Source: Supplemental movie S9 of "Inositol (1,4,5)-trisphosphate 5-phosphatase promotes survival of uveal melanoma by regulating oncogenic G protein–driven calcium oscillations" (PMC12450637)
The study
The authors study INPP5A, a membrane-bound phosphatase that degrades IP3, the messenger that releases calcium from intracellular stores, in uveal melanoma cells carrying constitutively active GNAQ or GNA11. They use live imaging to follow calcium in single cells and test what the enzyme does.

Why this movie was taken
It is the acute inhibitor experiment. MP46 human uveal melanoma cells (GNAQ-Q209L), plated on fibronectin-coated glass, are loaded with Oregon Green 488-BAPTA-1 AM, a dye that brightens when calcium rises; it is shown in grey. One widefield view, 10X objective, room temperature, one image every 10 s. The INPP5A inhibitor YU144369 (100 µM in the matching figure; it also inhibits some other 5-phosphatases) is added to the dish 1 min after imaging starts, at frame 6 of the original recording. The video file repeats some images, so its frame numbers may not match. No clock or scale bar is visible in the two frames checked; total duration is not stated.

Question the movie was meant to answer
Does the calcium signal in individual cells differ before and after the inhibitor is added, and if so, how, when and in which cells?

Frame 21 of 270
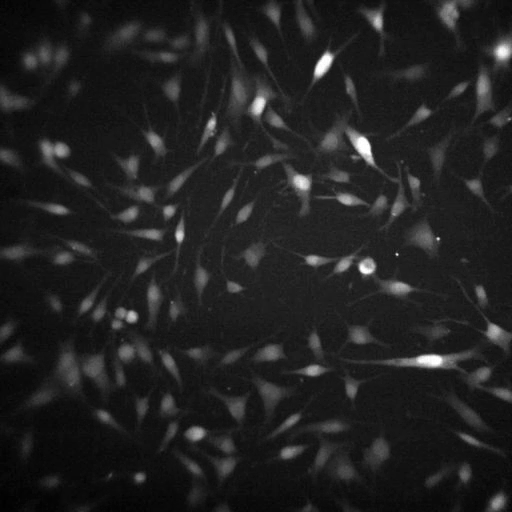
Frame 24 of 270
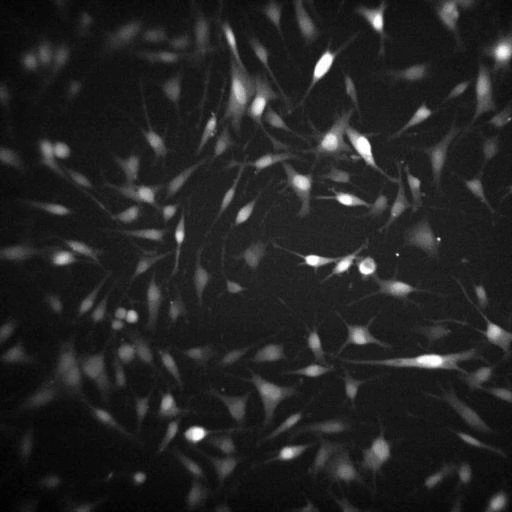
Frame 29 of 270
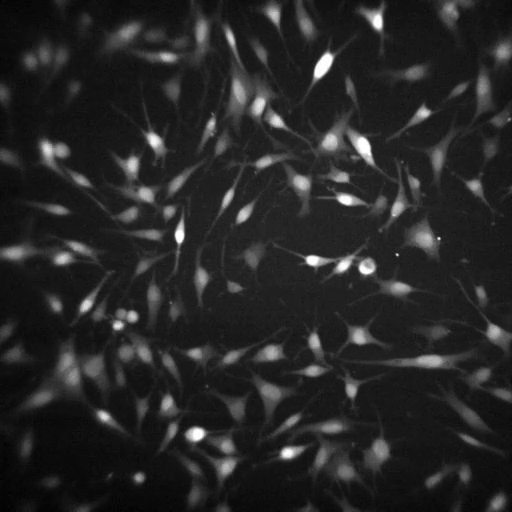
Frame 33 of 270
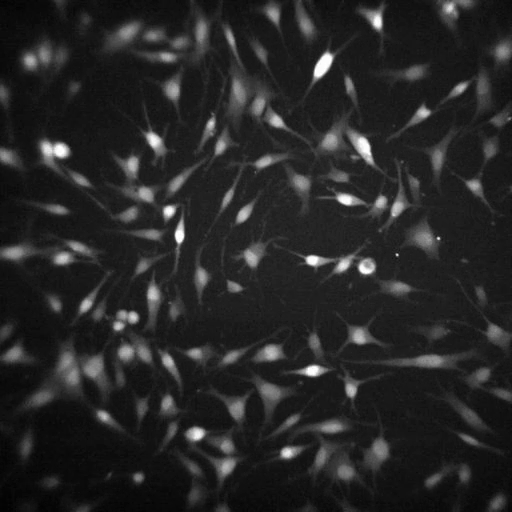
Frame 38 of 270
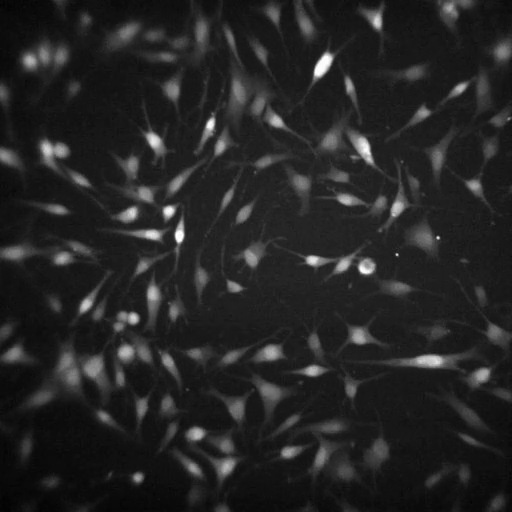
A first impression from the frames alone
The first calcium wave crosses the field, but cells fire as individuals within it. Seen: calcium is nearly flat through frame 18, then cells on the long spindle's side rise at frames 20-21 and the opposite half follows over about the next minute, with quiet cells left among the responders. Loose cells drift the same way just before. Inference: delivery of something by the fluid sets the broad order and each cell's threshold sets its exact time. That something could be the inhibitor, or ATP or another Gq agonist released by disturbed or damaged cells, which would act without INPP5A. The delay of about 80 s after addition fits either slow mixing and drug entry or an IP3 build-up.

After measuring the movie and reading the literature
Calcium sweep matches fluid drift after drug injection
In the one movie of drug addition, calcium rose in nearly all melanoma cells, on average earlier on the right than on the left, the same way two loose cells were drifting, so the order probably reflects how the added fluid spread, although no tracer or vehicle movie tests this.

No tracer, solvent movie or ATP blocker exists in these files, so the cause of the sweep is inferred, from one movie.

Uveal melanoma cells with mutant GNAQ were given a phosphatase inhibitor by pipette while calcium was filmed. The first reader saw the first calcium rise cross the field. It does. With repeated frames removed, cells are flat until about 70 s after addition; then 142 of 157 fire within about 110 s. Cells on the right lead: median half-rise is 94 s after addition at the right and 134 s at the left. A plane fit to 152 cells gives about 49 s across the field, 10 px/s. The trend beats all 2000 permutations but explains only 18-25% of the timing, and early and late cells mix. Residual timing is not shared by neighbours, and later spiking has no left-right order. So cells do fire as individuals within a broad sweep.

What sets the order? Two loose cells floating above the layer cross from right to left during frames 11-15 at 9-19 px/s. Their headings, 188 and 184 degrees, lie within the front's 187 degrees (95% 170-205). Methods describe 100 ul of tenfold stock added directly to 1 ml, with no mixing mentioned. The simplest account, about 75% likely, is that fluid movement spread the addition unevenly and each cell responded at its own time. Against it: only two floaters, of unknown height; surface debris is much slower; and cells fire some 30-50 s after floaters pass, so a lag must be assumed.

Other movies help partly. The same cell line without stated injection shows 16 of 170 cells firing in the matching period. In movie S10 an agonist added by the same protocol took about 150-220 s to act; one of two analysable panels showed an order and one did not. So an 80 s delay need not mean IP3 build-up.

What the fluid carried is untested. The inhibitor is likeliest (about 65%), but released ATP or solvent remain. The published control settles less than it seems: by eye, the control trace in Fig. 6A and percent dots in Fig. 6B look the same as the MP46 data in Fig. 4A and 4E. Either Fig. 4 cells had vehicle, or Fig. 6 shows cells that were not injected.

The paper plots the delayed first spike, not its spatial order. Passive carriage of a messenger past responding cells is known, nearest in astrocytes. What remains is a caution: first-spike latency in this movie includes delivery time and should not be read as enzyme kinetics.

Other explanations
1) ATP or another Gq agonist from disturbed cells, carried by the same flow (about 12-15%). For: floaters cross just before cells fire; cells that sense extracellular ATP can give such delayed fronts (PMC5640625). Against: no local radial source fits better than a plane (best centre far off the right edge); no neighbour correlation. Neither excludes a source outside the field. Untested: apyrase, P2Y block.
2) Solvent, temperature or handling effect (about 10%). The paper states a vehicle control, but its Fig. 6A trace and percent-oscillating dots look the same as the MP46 data of Fig. 4A and 4E. If Fig. 4 cells got vehicle, vehicle gave no early wave; if they were not injected, there is no displayed injection control. Undecided.
3) Shear from flow: bulk flow should start nearly everywhere together, so a 49 s sweep is not expected (about 5%, argument not test).
4) Regenerative cell-to-cell wave (<5%): residual Moran about 0, no later order. Low spatial density and 10 s sampling limit this test.
5) Artefact of repeats, focus or display (<2%): no drift, local-background traces, first-wave peak above 0.3 dF/F in 96% of cells.
6) Chance spatial trend: excluded by permutation (0/2000), but one field is one experiment.

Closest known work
Nearest opened: PMC5640625, astrocyte calcium waves whose distal part is carried by extracellular ATP spreading passively, about 9 um/s. Same: passive transport of a messenger past cells sets firing order. Differs: local mechanical source, tested with suramin and apyrase, astrocytes. 
PMC9586480 (opened): plant calcium waves travelling with a bulk-flow tracer; same logic, other system, real tracer.
PMC12450637 (opened): source; same first spike, no spatial analysis. 
PMC10965444 (opened): INPP5A loss raises calcium in GNAQ/11-mutant melanoma over days; no acute order in the passages read.
PMC2857883: abstract in search only.
Left as new: only a measured timing gradient in this one movie, and the caution that first-spike latency there includes delivery.

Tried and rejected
Radial-source fits (R2 0.178-0.179, no better than plane 0.183). Neighbour coupling of residuals (none). Order in later rounds (none in 5 windows). Dye brightness as cause of timing (rho 0.15, p 0.06). Background step as a drug tracer: not used, because S10 panels also jump abruptly at about u20-21 and stray light is possible. Median-trace analysis of S10 was too insensitive, replaced by detrended per-cell onsets chosen afterwards, so the S10 result is exploratory. A second, smaller rise in activity at about u45-50 follows a bright loose cell entering at u42-43; not pursued, no spatial order. Two literature searches on delivery gave nothing relevant to bath addition. S4 failed to load.

